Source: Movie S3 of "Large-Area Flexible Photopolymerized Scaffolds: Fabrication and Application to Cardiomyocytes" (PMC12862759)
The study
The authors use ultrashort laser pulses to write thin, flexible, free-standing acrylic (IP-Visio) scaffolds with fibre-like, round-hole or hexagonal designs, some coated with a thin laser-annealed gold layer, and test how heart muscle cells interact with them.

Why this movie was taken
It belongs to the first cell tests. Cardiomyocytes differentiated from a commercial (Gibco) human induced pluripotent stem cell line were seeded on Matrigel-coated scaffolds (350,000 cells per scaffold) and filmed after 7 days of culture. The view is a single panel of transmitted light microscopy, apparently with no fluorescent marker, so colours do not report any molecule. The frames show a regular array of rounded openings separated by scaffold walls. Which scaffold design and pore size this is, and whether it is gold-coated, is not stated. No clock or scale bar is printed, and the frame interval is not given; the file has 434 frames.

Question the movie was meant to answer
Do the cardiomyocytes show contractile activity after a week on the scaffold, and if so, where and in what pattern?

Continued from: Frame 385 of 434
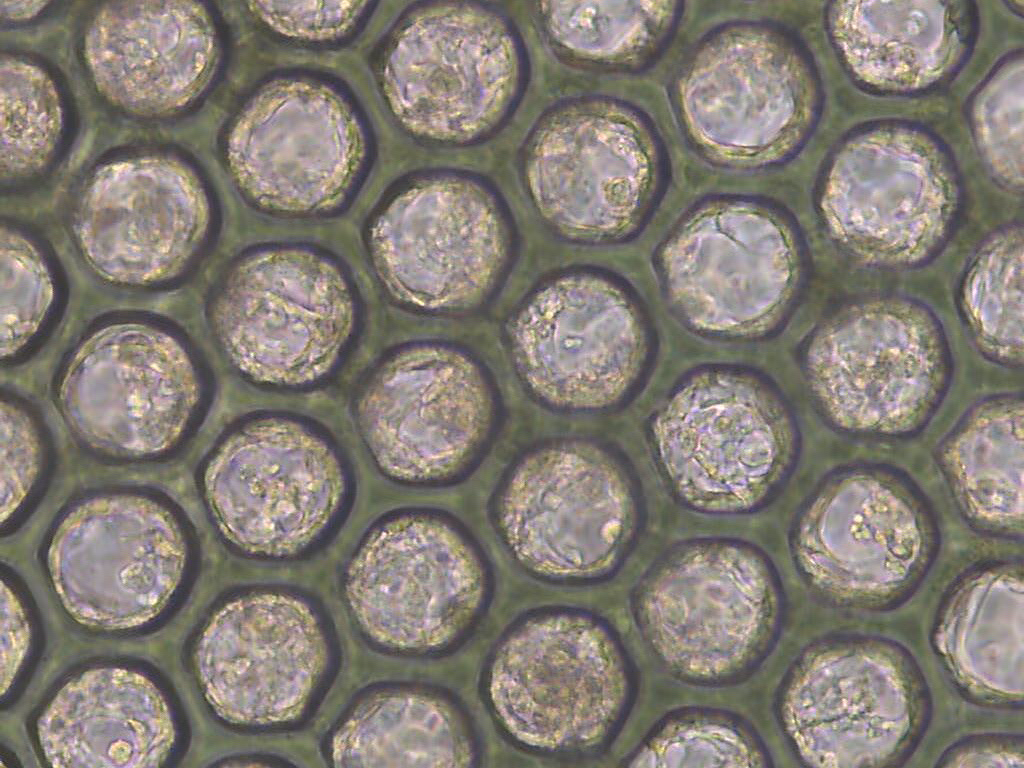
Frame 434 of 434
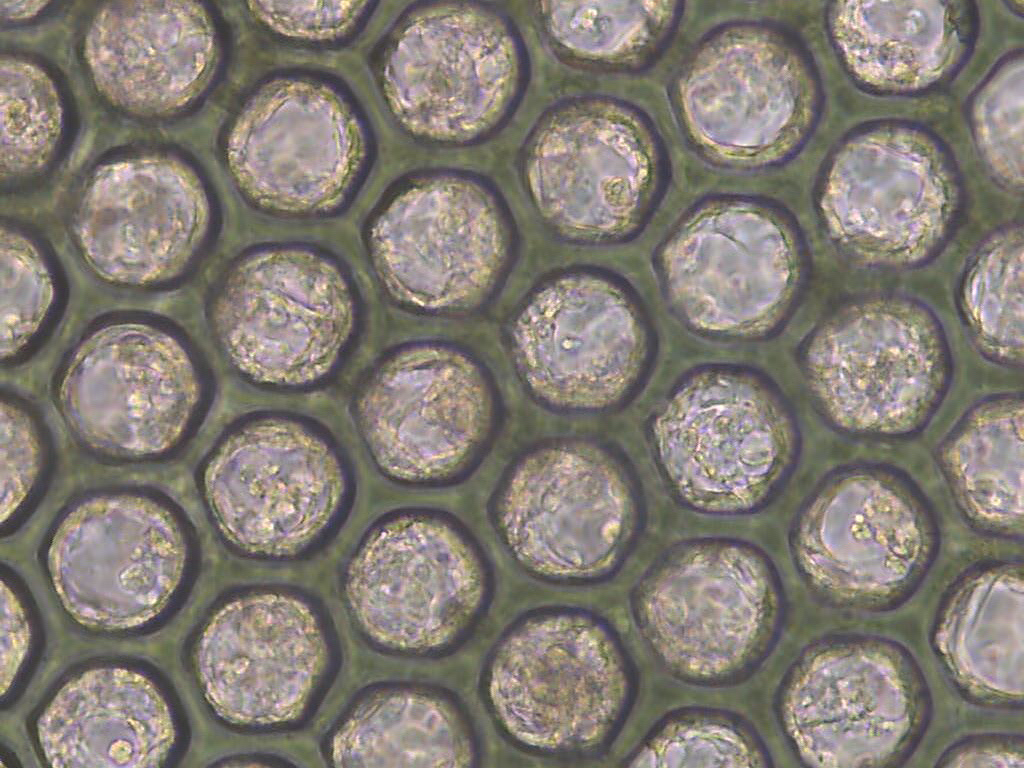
The recording ends as a new contraction begins. After two full beats since the previous note, the tissue lay still for several frames and then, in the final frame, most pockets jump more than halfway to their contracted shape at once. The ring-like fold near the upper edge collapses and the contents of most pores start moving inward. Between beats the still tissue is in its resting state, in which a pacemaker-like depolarisation probably builds toward threshold. Each contraction fills about ten frames, roughly half the cycle, and the onset is much quicker than the recovery.

The strand across its pore, the rounded body against its wall and the rounded-body clusters all remain in place, so the attachments carry the load without visible slippage.

The movie therefore supports sustained, probably spontaneous contraction after a week. It is strong in some pores and slight in others, but it is synchronous across the field. The walls do not visibly bend, and the route by which the pockets are coupled is not shown.

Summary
Human iPSC-derived cardiomyocytes form pockets of tissue anchored to the pore walls. In such cells generally, spontaneous depolarisation admits calcium, the sarcoplasmic reticulum releases more, and sarcomeres shorten until calcium is cleared.

The recording opens with the tissue contracted. It relaxes by about frame 10, contracts again by frame 15 and is beginning to let go at frame 20. Contraction starts 23 times from frame 14 to the last frame, with 22 complete beats between. Each contraction lasts about 10.4 frames, rises in two or three frames and relaxes more slowly. In most pores the contents move inward as it begins and outward as it ends. Beats are about 16 frames apart at first and later mostly 17–21, with pauses that stretch two intervals to about 23.

The pockets return to nearly the same resting shape and contract by nearly the same amount from first to last, so attachments carry the load without visible slippage. Any wall movement is much smaller than the tissue movement. Neither calcium nor force is visible, and without a frame interval beats per minute cannot be given.

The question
The movie answers yes. Contractile activity is clear and lasts to the end. It is probably spontaneous, since no stimulus is described.

The cells contract as local deformations inside the pores, large in some (the densely packed pore, the ring-fold pore near the upper edge, a pore at the edge of the field) and slight in others. The pattern is synchronous: all 38 pores large enough to measure follow the same uneven beats, starting within about a frame of each other. The ring-like fold is open at rest and lost at full contraction. The route of coupling is not shown, nor is synchrony beyond this field.

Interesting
First, the beat is irregular, but only in its rests. Contraction length hardly varies, while the rest runs from about 6 to 13 frames and is longest around frames 135–148 and 269–281. Unstable or competing pacemakers could do this, and so could handling or cooling, since such cells beat more slowly when cooled (PMC10098744). Dropped frames could mimic it, but would have to fall almost only in the rests. I am confident of the pattern, not its cause. Timestamped voltage imaging at controlled temperature would test it.

Second, walled-off pockets share this uneven rhythm, which independent pacemakers would almost never match. Cells bridging the walls could couple them electrically. Faint texture over some wall segments changes with the beat and may be out-of-focus tissue there, though scattered light could also cause it. Mechanical coupling is possible: cardiac spheroids that touch only through a movable surface can synchronise (PMC8313529). The nearly still walls make that less likely here but do not exclude it. My confidence is high for synchrony, low for route. Faster imaging, connexin-43 staining, gap-junction blockers and cutting bridges would help.

Third, contraction starts almost together but relaxes at different times, reaching half recovery about 7 to 12 frames after onset depending on the pore, so tissue stays displaced for about half of each cycle. Slow calcium clearance in immature cells or slow recoil of differently loaded tissue could explain this. I am confident of the timing, not the cause. Simultaneous calcium and motion imaging, with SERCA inhibition and scaffolds of different stiffness, could separate these.

